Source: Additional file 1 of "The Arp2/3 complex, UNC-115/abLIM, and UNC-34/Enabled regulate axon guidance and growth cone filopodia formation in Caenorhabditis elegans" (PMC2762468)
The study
The authors use mutants of actin-regulating genes (arx genes for the Arp2/3 complex, unc-115/abLIM, unc-34/Enabled) to test what these proteins do in axon guidance and in growth cone shape and behaviour in living worms.

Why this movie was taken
It is the wild-type reference for time-lapse films of the same kind of growth cone in mutants. It shows the commissural growth cone of a VD motor neuron in an early second-stage (L2) larva, anaesthetised with muscimol on an agarose pad, filmed in the region between the ventral and dorsal muscle quadrants. Green is GFP from the unc-25::gfp transgene, which labels the VD/DD motor neurons and shows their shape; it does not report actin. Single panel, Leica DMR microscope with wide-field light source, one image every 120 s, printed clock 0 to 36 min. Scale bar in the first frame 5 µm. The authors score dynamic projections under 0.5 µm wide as filopodia. Image orientation is not stated for this movie.

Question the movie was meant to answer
How do the shape, protrusions and position of a wild-type VD growth cone behave over time?

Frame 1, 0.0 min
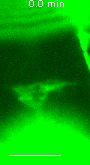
A VD motor neuron is sending its axon across the worm's flank, with the growth cone at its tip sampling the route. From other work, VD neurons born after hatching first extend along the ventral nerve cord, then turn dorsally between the epidermis and its basement membrane. UNC-6/netrin, secreted ventrally, repels them through UNC-5 and UNC-40. Actin drives the exploration: Arp2/3 nucleates branched networks, Enabled promotes filament elongation, and UNC-115 links to filaments. The wild-type film sets the baseline for how protrusions form, last and relate to advance when all three are intact. GFP here fills the neuron, so it reports shape, and actin has to be inferred.

The growth cone has left the intensely labelled region at its base, probably the ventral cord, joined to it by a narrow axon neck. It is fanned broadly, about 6 µm across including its tips, and its leading edge lies roughly perpendicular to the axon. One side tapers into a thin, filopodium-like projection; the other ends more bluntly. Dim patches within the fan may be thinner lamella or gaps between protrusions. About 4 µm of unoccupied territory lies ahead, before the probable dorsal muscle region. A thick neighbouring process, probably another VD/DD commissure, already spans part of it. One frame cannot say whether the cone is advancing or paused.

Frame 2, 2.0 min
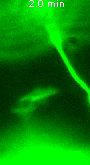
The growth cone is contracting rather than moving forward, and most of the loss is on the flank away from the neighbouring commissure. That flank's upper corner has drawn in, so its outermost edge lies over 1 µm closer to the neck. The lower corner, barely a bump before, now stands out as a finger because the membrane above it withdrew; it reaches no farther from the neck than it did. On the commissure side the thin projection has lost only its faint tip, less than half a micrometre, and ends bluntly. The cone's span has fallen from about 6 to under 5 µm, and a dim opening persists between its bright arms. Probably retrograde flow or disassembly now outpaces actin assembly at the margins, more on one flank than the other.

The neighbouring process, now seen as a continuous axon entering the dorsal region, supports its identity as a commissure. It has shifted and tilted along with the muscle edge, so the worm has probably moved or rolled slightly. The gap ahead looks narrower and the neck fainter, but neither can yet be taken as axon advance.

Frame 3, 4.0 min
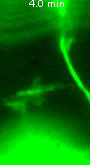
The growth cone has switched from drawing in to extending on several sides, without clear net advance. The flank that had gone blunt by 2 min now sends a thin filopodium toward the neighbouring commissure. It is over 1 µm longer and fades just short of that axon, so contact is not shown. A second protrusion, about 1 µm long, has appeared on the dorsal face, pointing along the migration route, while the far-flank finger has lengthened and its tip looks split. The span is back above 6 µm. Regrowth on a side that retracted minutes ago suggests protrusion sites are reused, probably through renewed actin polymerisation at the tips, with Enabled a plausible elongation factor.

The cone's core has barely shifted, yet the dorsal muscle edge has moved away, so the narrower gap at 2 min reflected worm movement or focus rather than advance. The commissure's swelling at that edge now resolves into a slimmer axon with a small side spur, whose origin is uncertain given the same shift.

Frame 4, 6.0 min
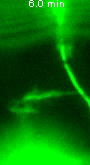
The growth cone has now pushed its filopodium as far as the neighbouring commissure, and has largely given up the one aimed along its route. The sideways filopodium has crossed the remaining gap of roughly 0.7 µm and its faint tip meets the axon's outline, though this wide-field view cannot separate touching from overlap in depth. Its base has thickened outward, so cytoplasm has probably followed the actin-supported extension. The dorsal protrusion has shrunk to a short stub, so it lasted only a few minutes and did not lead a step forward.

Nearer the axon neck, a second arm now extends toward the commissure side as well, leaving two transverse arms with a clearer opening between them. The muscle edge, commissure and cone all moved ventrally together, so the cone's shift is tissue movement, not retraction. The commissure's pinched spot, absent at 4 min, probably reflects the same movement or focus, rather than a break.

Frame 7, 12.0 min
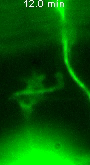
The growth cone has shifted its protrusive activity from sideways to dorsal, along its route. At 8 min it sent out a thin dorsal filopodium nearly 2 µm long, rooted slightly to the far-flank side of the 6 min stub; by 10 min a shorter, looped protrusion spanned both positions, and by 12 min a broad, ragged veil. This stretch of the dorsal face is therefore active repeatedly, though not from one fixed point. Wild-type VD filopodia average about 1 µm and 5 min (PMC4302909), so this one was long but brief. Probably a filopodium explored first, then branched actin, an Arp2/3 product, widened the protrusion behind it.

The sideways filopodium no longer reaches the commissure. Its tip had faded just short of the axon by 8 min, met the axon's outline again at 10 min, and now turns dorsally beside it, so any contact was intermittent. A thin far-flank filopodium seen at 10 min is also gone. Meanwhile the arm nearest the neck has collapsed into a V around the persistent opening, exposing more of the neck. This dorsal redistribution suggests the start of an advance, but tissue shift still obscures the net distance. The commissure's pinch is gone, which argues against a break.

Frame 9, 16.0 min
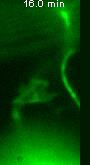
The growth cone is consolidating its rear into axon while keeping most of its protrusive membrane on the dorsal side. By 14 min the V next to the neck had condensed into a compact swelling and the persistent opening had closed. At 16 min a narrow shaft with that swelling joins the cone at its far-flank corner. Probably the actin-rich margins there collapsed and microtubules bundled in the new shaft, though GFP shows neither.

The dorsal veil persists but is rebuilt every couple of minutes: it became a rounded lobe with a bright rib, then an irregular lobe with dim patches and a finger bent toward the commissure. At 16 min a faint, broad strand also runs nearly 2 µm beyond the lobe, slanting dorsally toward the commissure, so the cone is probably sampling its route well ahead of its main margin. The dorsally turned tip of the sideways filopodium was gone by 14 min, leaving a shorter, tapered arm. The far-flank filopodium last seen at 10 min had reappeared at 14 min and was lost by 16 min, so that site was reused.

The cone, neck and muscle edge all lie further ventrally and the commissure bows more, so the tissue has shifted. The main margin's forward progress remains unproven.

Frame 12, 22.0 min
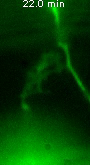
The growth cone is now advancing dorsally, which the earlier notes could not establish. Its axonal swelling and the dorsal muscle edge shifted by similar amounts, so they serve as a tissue reference. Against it, the main leading margin has moved nearly half again as far from the swelling and closed most of the gap to the muscle edge, mainly after 18 min. The lobe at the front now fills about the place the faint strand touched at 16 min. The strand itself was gone by 18 min, so it may have explored that ground before the bulk of the cone entered it.

At 18 min the cone still held two arms toward the commissure, the rear one trailing a thin filopodium. That filopodium was gone by 20 min, when finer dorsal projections had extended ahead; by 22 min they had given way to a broad, hooked lobe beside the commissure, and the rear arm was a stub with a faint thin tip. The cone's body has become a slanted column behind the new front.

Probably actin assembly is concentrating dorsally while older side protrusions disassemble and cytoplasm flows forward. The lobe lies very close to the commissure, but contact is unproven. The commissure's new kink could be pulling, but tissue movement or focus could also explain it.

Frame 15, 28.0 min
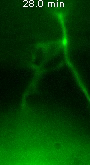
The growth cone has reached the dorsal muscle edge, where it is spreading sideways while its rear narrows into axon. By 24 min the hooked lobe had become a broad, faint veil. By 26 min it had flattened along the muscle edge, and by 28 min it was a transverse margin carried on thin struts around openings. Measured from the neck, the front gained only about 15%, nearly all by 26 min, so advance has slowed. The muscle's blurred edge also spread about 1 µm ventrally at 24 min without the neck moving, probably through focus or roll, so the margin now overlaps it and its exact position against the muscle is uncertain. In other work, VD growth cones stall for hours at this juncture, collapse and re-form before entering the space between muscle and epidermis (PMC7713079). This shape fits that stage, though no breakthrough is visible.

The slanted column has thinned to a shaft, probably through collapse of its margins and microtubule bundling; the rear arm, a thin filopodium at 24 min, had nearly gone by 26 min. Another arm has met the commissure's outline since 24 min, suggesting adhesion, though depth overlap remains possible. The leading margin has reached the commissure at a bead since 26 min. The bead brightened sharply at 24 min, as the veil arrived; its excess exceeds the margin's own signal, so simple overlap is unlikely, but sharper focus could contribute. The kink by the muscle edge has straightened, yet the commissure bends toward the cone where the arm meets it, by about 30° at 26 and 20° at 28 min. Lesser bends preceded the arm, so pulling is possible but unproven.

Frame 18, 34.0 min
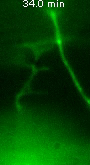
The growth cone is still held at the dorsal muscle edge, where it spreads along the probable barrier without gaining ground. Its margin now reaches about 40% farther from the commissure's bead than at 28 min, most of that by 30 min, yet is no more dorsal relative to the neck. A faint streak continues past the commissure at 34 min, so the margin may cross it. The struts and openings have given way to a funnel-shaped lamella on a thin stalk, consistent with a cone spreading against an obstacle. Probably actin assembly persists laterally while dorsal protrusion is blocked.

The lower arm had withdrawn from the commissure by 30 min and now ends freely, so any adhesion there was temporary; the commissure's bend at that point has eased to about 10°, while the margin still meets the bead. The narrowed shaft is not quiescent: a fine side filopodium near the neck, clear since 32 min, persists at much the same length. It lies where the cone's rear arm used to be and where a faint trace remained at 30 min, so it is probably regrowth from that remnant. The dim gap between funnel and shaft is probably a link too thin or out of focus to resolve, since it was continuous at 32 min.

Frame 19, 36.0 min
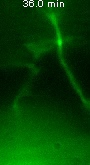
The growth cone remains stalled at the dorsal muscle edge, still redistributing membrane along the barrier. Its far-flank margin has drawn in by about a fifth relative to the bead, while the streak beyond the commissure is longer and clearer. This strengthens the case that the margin crosses the axon, though over or under it is unknown. The funnel has become a fuller, shorter lamella, probably as its edge retracts and the interior fills in.

Behind it, the lower arm toward the commissure has disappeared, and a faint process now runs along the far flank, although blurred muscle-edge signal could contribute. The fine filopodium near the neck is no longer resolved; the shaft and ventral commissure have also blurred, so defocus may hide it, and the funnel–shaft link too.

Over 36 minutes, this wild-type cone rebuilt short-lived protrusions, advanced mainly in one episode, then spread at the barrier. No dorsal breakthrough is seen. The underlying actin dynamics remain inferred.

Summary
A VD motor neuron's growth cone explores the lateral epidermis by building and dismantling protrusions, with the axon consolidating behind it. Netrin repulsion is known to direct this dorsal migration; actin presumably drives the protrusions, but GFP shows only shape.

From 0 to 6 min, the cone contracted and then re-extended with no clear net advance. Filopodia came and went within minutes, and one met the neighbouring commissure's outline at 6 and again at 10 min. From 8 to 12 min, protrusion shifted dorsally, from a thin filopodium to a broad veil. By 14–16 min, the rear had condensed into a shaft and swelling while the front kept remodelling and sent a faint strand ahead.

Dorsal advance became clear after 18 min. Measured from the swelling or neck, the main front gained roughly 2.5 µm between 16 and 28 min, nearly all by 26 min. It then lay at the dorsal muscle edge and spread sideways, where VD cones are known to stall for hours (PMC7713079). By 36 min it had gained little more dorsally. The worm's movement required internal landmarks throughout.

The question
The movie answers the question partly. Shape and protrusion are clear: the cone changes from a broad fan (0 min) through side-arm and filopodial remodelling (4 min) and a dorsal veil over a consolidating rear (12–16 min) to a transverse margin on a narrow shaft (28–36 min). Many protrusions last only one to three frames, in keeping with the roughly 5 min average for wild-type VD filopodia (PMC4302909), though sites can be reused. Position is less certain: advance is episodic, mainly 18–26 min, followed by a stall at the muscle edge, whose blurred border itself shifts. Tissue shift, defocus and 120 s sampling limit exact speeds and filopodial lifetimes. One cone cannot establish wild-type variability, and neither actin roles nor dorsal breakthrough is shown.

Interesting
1. The cone repeatedly approached the neighbouring commissure. Its margin met a bead there from 26 to 36 min, with a streak beyond from 34 min; the bead had brightened just as the veil arrived at 24 min. The commissure bent most, by about 30°, while an arm met it at 26 min, but it also bent less strongly without the arm. The commissure could offer adhesion or simply be crossed. Association is fairly certain, contact and pulling are not. Two-colour membrane labels with confocal sectioning, or ablating the commissure before the cone arrives, would test this.

2. Rear consolidation (14–16 min) and a faint forward strand (16 min) preceded the clear advance, and by 22 min the front lobe filled about the place the strand had reached. Exploration may select the path, and microtubule capture may stabilise the shaft. The order is moderately certain, the cause speculative. Imaging tubulin or EBP-2 with an actin reporter, across many cones, would test it.

3. Side processes persisted or regrew on the narrowed shaft: a filopodium near the neck (32–34 min), where the cone's rear arm had been, and perhaps a far-flank process (36 min). The consolidating axon may keep protrusive competence at old protrusion sites. I am fairly sure of the first, less sure of the second, which muscle-edge blur could mimic. Faster z-stacks with an actin reporter could separate new growth from leftover margin.

